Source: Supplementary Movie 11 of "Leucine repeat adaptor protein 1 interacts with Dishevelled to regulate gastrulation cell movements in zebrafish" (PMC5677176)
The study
The authors examine how Lurap1, the scaffold protein Dishevelled and the kinase JNK relate to cell shape, cell protrusions and cell movement during convergence and extension in zebrafish gastrulation.

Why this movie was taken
It is one of a set of live recordings of single transplanted cells under different treatments. Here the embryos were injected at the 1-cell stage with mRNA (80 pg) for Xdd1, a Xenopus Dishevelled lacking the PDZ domain. Labelled donor cells were moved at sphere stage into unlabelled recipients injected with the same mRNA, so only donor cells are visible. Cells lying in the notochord were filmed at about 90% epiboly. Green is membrane GFP (cell outline and protrusions); red is Histone2B-RFP (nucleus). Single panel, fluorescence, anterior at the top, so mediolateral is left-right. Frames were taken every 15 or 30 s for 15 or 30 min; which applies here is not stated. No clock or scale bar is shown.

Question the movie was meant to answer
What shape does an Xdd1-overexpressing notochord cell have, and what kinds of protrusions does it make, in which directions, over time?

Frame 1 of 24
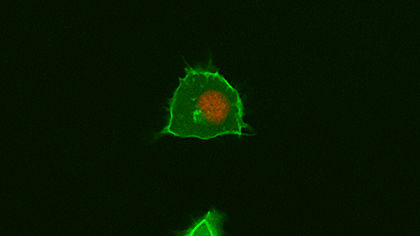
This notochord cell sits in axial mesoderm that should be converging toward the midline and extending head to tail, packed among recipient cells that carry the same Xdd1 mRNA but no label. In normal late gastrulation, planar cell polarity signalling helps such cells elongate mediolaterally and align their bodies and protrusions along that axis, so that they intercalate between anterior and posterior neighbours (PMC5882663). Xdd1 lacks the PDZ domain, and in Xenopus it causes convergent extension defects like those of Dishevelled knockdown (PMC6095615), so the movie probes what shape and protrusive polarity remain.

The cell starts out poorly elongated: membrane GFP outlines a dome about as long as it is wide, with a broad anterior face and a nearly straight posterior one. It is still protrusive, sending thin, filopodium-like spikes from the anterior face, shorter ones along both sides, and larger extensions from the two posterior corners, while the posterior edge between them is nearly smooth, with only a faint, fine spike. Protrusions therefore point anteriorly as well as mediolaterally, though one frame cannot show which persist. Short membrane lines already run inward from the anterior cortex, perhaps folds or dents made by neighbours. Histone2B-RFP fills a round, uncondensed interphase nucleus, so the rounded shape is not mitotic rounding. The membrane GFP beside the nucleus is probably Golgi or endosomes. Another donor cell lies posteriorly.

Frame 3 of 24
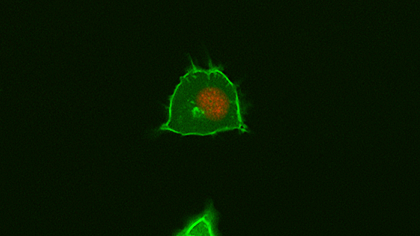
The cell is remodelling its protrusions without repolarising, and the turnover differs from site to site. At one posterior corner, the thin process that reached out mediolaterally shortens step by step into a compact, forked stub. This probably reflects actin filaments disassembling or being pulled back faster than they grow at the tip, though a thin process can also tilt out of the focal plane. The opposite corner keeps its extension.

Two of the anterior spikes persist at nearly the same bases, so the anterior-directed protrusions are not just momentary flickers. Short, faint extensions also appear along one side, while the posterior edge stays mostly smooth. Protrusive activity is thus still spread over anterior and lateral faces, consistent with weakened planar polarity input, although without a control cell here that link is inferred.

The body does not elongate mediolaterally. It and the posterior donor cell shift slightly anteriorly together, which suggests tissue or stage drift rather than active crawling.

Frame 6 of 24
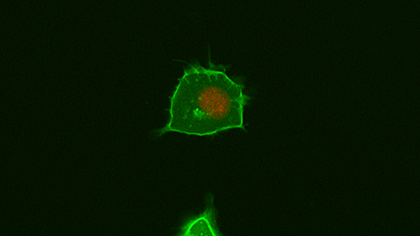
The cell is shifting its protrusive activity along one lateral face while the anterior face stays active. The shrinking posterior corner loses its forked stub, leaving a small spike. Just anterior to it, membrane GFP thickens along the flank, then gathers into a short, bushy protrusion beside the nucleus. The shoulder above also becomes angular, turning the dome into a broader polygon. New actin assembly probably drives this outgrowth, though pulling by unlabelled neighbours could sharpen the shoulder.

Anteriorly, one filopodium-like process sweeps sideways into a long, curved thread, while the other lengthens and swings upright from nearly the same base. Persistent bases with pivoting shafts suggest that these processes probe or are bent by neighbours. Fainter, sheet-like membrane also spreads between them.

The opposite posterior corner keeps its extension and the posterior edge stays mostly smooth. Mediolateral protrusions therefore still form, but they do not replace the anterior ones, and the slight broadening is not clear mediolateral elongation.

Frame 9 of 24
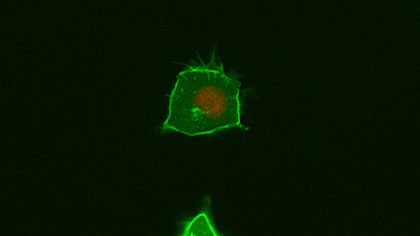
The cell is concentrating its protrusive activity on the anterior face while the lateral outgrowth beside the nucleus collapses. Anteriorly, the single upright filopodium fades, faint membrane spreads around its base, and a fan of several spikes emerges, one of them rising from a broad, tapered base. The sequence suggests actin bundling within or alongside a thin sheet, although a spike could also swing into focus. The sideways thread persists throughout, so long-lived and rapidly replaced filopodia coexist here.

On the flank, the bushy protrusion thins to faint wisps and the cortex straightens, so that outgrowth was not stabilised. Just posterior to it, the corner spike extends again into a thin, beaded process with a bright tip, while the opposite corner's extension shortens. Mediolateral protrusions thus keep forming and failing without building two stable ends. The posterior edge bows slightly, perhaps under neighbour tension, but the body still does not elongate mediolaterally.

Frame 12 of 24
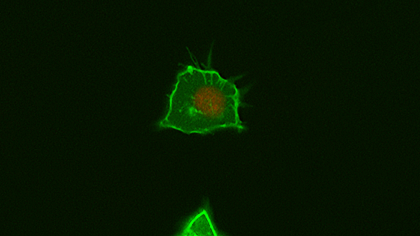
The cell is spreading its protrusive activity from the anterior face around the anterior-lateral shoulder and back onto the flank that had just quietened. The faint membrane sheet at the shoulder resolves into tapered spikes pointing obliquely outward, and new ones follow beside the nucleus, where the cortex thickens. Actin is probably bundling within thin lamellae, as suggested for the anterior fan. Renewed outgrowth shows that this flank can restart, but still not as one stable mediolateral process.

Anteriorly, the upright spike and its slanting neighbour persist, while the long-lived sideways thread finally shortens and membrane GFP gathers into a knot near its base. The short membrane lines that have run inward from the anterior cortex since the start now reach deeper and multiply toward the shoulder. They may be surface folds, filopodial roots or indentations made by unlabelled neighbours. A separate line appears over the nucleus, detached from the cortex in this plane, so it could be a groove in the nuclear surface or a deeper part of such a fold.

The beaded corner process shortens to a stub. The shoulder draws inward and the anterior face narrows, making the cell more trapezoidal rather than clearly elongated mediolaterally.

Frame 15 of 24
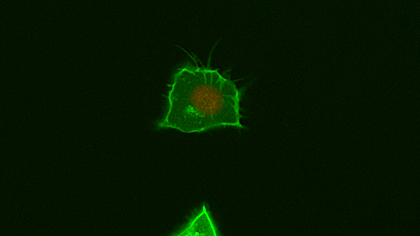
The cell is lengthening spikes on both flanks while its anterior face stays active, so its activity is becoming more widespread rather than more mediolateral. On the flank that had carried only stubby spikes, two lengthen; one of them has kept its base since about frame 9. On the opposite flank the broad oblique protrusions thin into finer spikes, and new short ones appear closer to the posterior corner. Neither side builds a dominant process, as though actin assembly is triggered locally but not reinforced at one site.

Anteriorly, the long filopodia persist but splay apart, one lengthening and curving sideways, probably by growth plus pivoting or neighbour movement. The membrane knot at the old thread's base disperses into a low ruffle, perhaps membrane recycled from the retracted thread, and the anterior face widens slightly. The inward membrane lines persist, favouring lasting folds or indentations over brief filopodial roots, while the line over the nucleus slides posteriorly.

The posterior edge stays mostly smooth, with a short, fine spike or two starting to show, and the body remains poorly elongated. The posterior donor cell also points anteriorly, although its tall, hazy process has shortened to a small spike, so this direction is not unique to one cell.

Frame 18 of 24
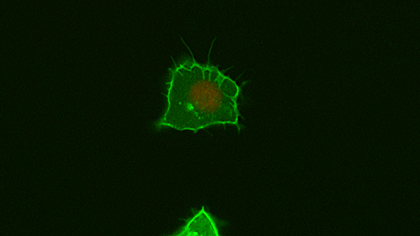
The cell is reshaping its membrane at the anterior-lateral shoulder, while its protrusions also grow from the posterior side. Inward membrane lines at the shoulder sharpen and join the cortex around a rounded compartment beside the nucleus, and the overlying edge bulges outward. This gradual change makes a brief filopodial root unlikely. It could be a deep fold or an indentation made by an unlabelled neighbour, or possibly a large vacuole; a bleb is less likely because spikes still project there. One optical plane cannot decide.

The two longest anterior filopodia persist and swing more upright, while the shorter one between them disappears and a new spike rises at the opposite anterior corner. Flank spikes stay short. The fine spikes on the posterior edge, previously faint, lengthen into distinct filopodium-like processes, and one corner process swings posteriorly. Protrusion is therefore even less confined to the mediolateral axis, consistent with disrupted Dishevelled-dependent polarity, and the body remains poorly elongated.

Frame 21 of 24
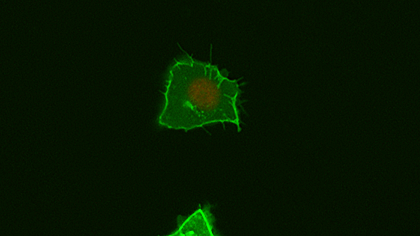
The cell is relaxing the membrane folds at its anterior-lateral shoulder while still failing to settle on mediolateral protrusions. The inner boundary of the rounded compartment breaks up, leaving short inward lines and an interior continuous with the cytoplasm. This favours a cytoplasmic lobe framed by folds or neighbour indentations over a sealed vacuole, although a slight focal shift could also open the outline. Spikes still fan from this shoulder and flank, and a small rounded bulge finally appears just anterior to it, perhaps a bleb or the edge of a sheet.

The two long anterior filopodia keep their bases but shorten modestly, suggesting slow retraction or tilting. One posterior corner loses its extension and becomes blunt, whereas the other keeps a posterior-pointing process that gains a bright tip. Fine spikes also persist on the posterior edge, so posterior protrusion is not just momentary. The body remains a broad, poorly elongated polygon, consistent with weakened planar polarity.

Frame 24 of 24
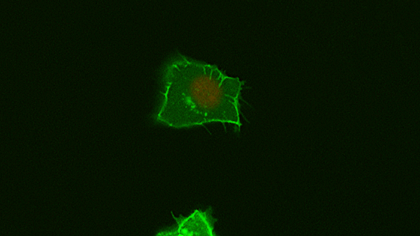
The cell is withdrawing its long-lived anterior filopodia while still protruding elsewhere, so even its longest anterior processes are temporary. The upright filopodium shortens to a small tip remnant and then vanishes. That stepwise loss favours retraction, though tilting could add to it. The slanting one also shortens as hazy membrane spreads around that anterior corner and down the adjoining flank, probably a lamella or membrane lying partly out of focus.

The small bulge by the opposite shoulder disappears quickly, as a bleb or a sheet edge could. Along that flank, a faint sheet flares beside the cortex and gives way to thin spikes, some angled posteriorly. The shoulder's inward folds remain. Two fine posterior spikes keep their bases, while the nearby corner process fades.

The body widens modestly, its length-to-width ratio rising from about 1.13 to 1.24 along the mediolateral axis, perhaps partly through the hazy membrane. It also sits farther from the posterior donor cell than at frame 12, as its posterior edge moves anteriorly and the donor's tip does not follow. That could be tissue extension or the cell's own movement, and is not simple drift.

The cell thus ends as a broad polygon without two dominant mediolateral protrusions. That fits disturbed Dishevelled-dependent polarity with protrusive machinery still working. Since reducing Dishevelled activity is reported to prevent protrusions and raising it to randomise them (PMC7554312), Xdd1 may not act here as a simple loss of function, but this movie alone cannot establish the cause.

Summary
In normal gastrulation, planar polarity signalling helps notochord cells elongate mediolaterally and align protrusions along that axis, so they intercalate and extend the body (PMC5882663). Xdd1 causes convergent extension defects like those of Dishevelled knockdown in Xenopus (PMC6095615). The frame interval is not stated, so times are frame numbers.

At frame 1 the cell is a poorly elongated dome with anterior spikes, short spikes on both flanks, processes at both posterior corners and a nearly smooth posterior edge. By frame 6 one corner process has shrunk, and a bushy flank protrusion forms, then collapses by frame 9. Anterior and shoulder spikes fan out over frames 9–12, and spikes lengthen on both flanks by frame 15. Posterior-edge spikes, faint before, become distinct by frame 18, when a rounded compartment lies at the shoulder; its boundary opens by frame 21. The upright anterior filopodium is gone and the slanting one nearly so by frame 24, while flank and posterior spikes remain. The protrusive machinery therefore works throughout, but the body becomes a broad polygon without settling on two stable ends.

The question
The cell is broad and poorly elongated, changing from a dome (frame 1) through a trapezoid (frame 12) to an irregular polygon (frame 24). Its length-to-width ratio stays near 1.1–1.2 until a modest mediolateral widening to about 1.24 at the end, against roughly 2.5–3 for the wild-type notochord cell in the study's companion movie. It makes mainly thin filopodium-like spikes, plus short bushy or sheet-like protrusions and corner processes. These point anteriorly and mediolaterally from the start, obliquely from the shoulder by frame 12, and clearly posteriorly by frame 18. The longest spikes are anterior. Most flank protrusions form and fail, but one short flank spike lasts as long as the anterior ones.

The movie answers clearly for this cell's visible shape and directions, but only partly for Xdd1 cells generally: it shows one main cell in what appears to be one optical plane. Nor does it show the mechanism: reduced Dishevelled activity is reported to prevent protrusions and increased activity to randomise them (PMC7554312), so this actively protruding cell may not be a simple loss of function.

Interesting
Membrane lines run inward from the anterior cortex from frame 1, deepen and spread to the shoulder from about frame 11, and frame a rounded compartment at frame 18 before partly shrinking. They could be folds or indentations made by unlabelled neighbours. I am confident they persist, but unsure what they are. Z-stacks with neighbours labelled in a second colour would distinguish these.

Filopodium lifetimes differ between sites but not simply by direction. Two long anterior filopodia last about 15 frames, and one short flank spike keeps its base from about frame 8 to the end, while other flank outgrowths last only a few frames. Some may be stabilised by adhesion to neighbours or matrix. The difference is fairly clear, its cause speculative. Tracking lifetimes with an F-actin reporter and labelled cadherin, then perturbing adhesion, would test it.

The perinuclear membrane GFP, probably Golgi or endosomes, stays on the same side of the nucleus from frame 1 to frame 24, although from about frame 17 part of it strings out as spots along the posterior side of the nucleus. Internal polarity might therefore outlast the changing protrusions. Confidence is low from one cell. Golgi and centrosome markers, mapped against the body axes in many control and Xdd1 cells, would test it.

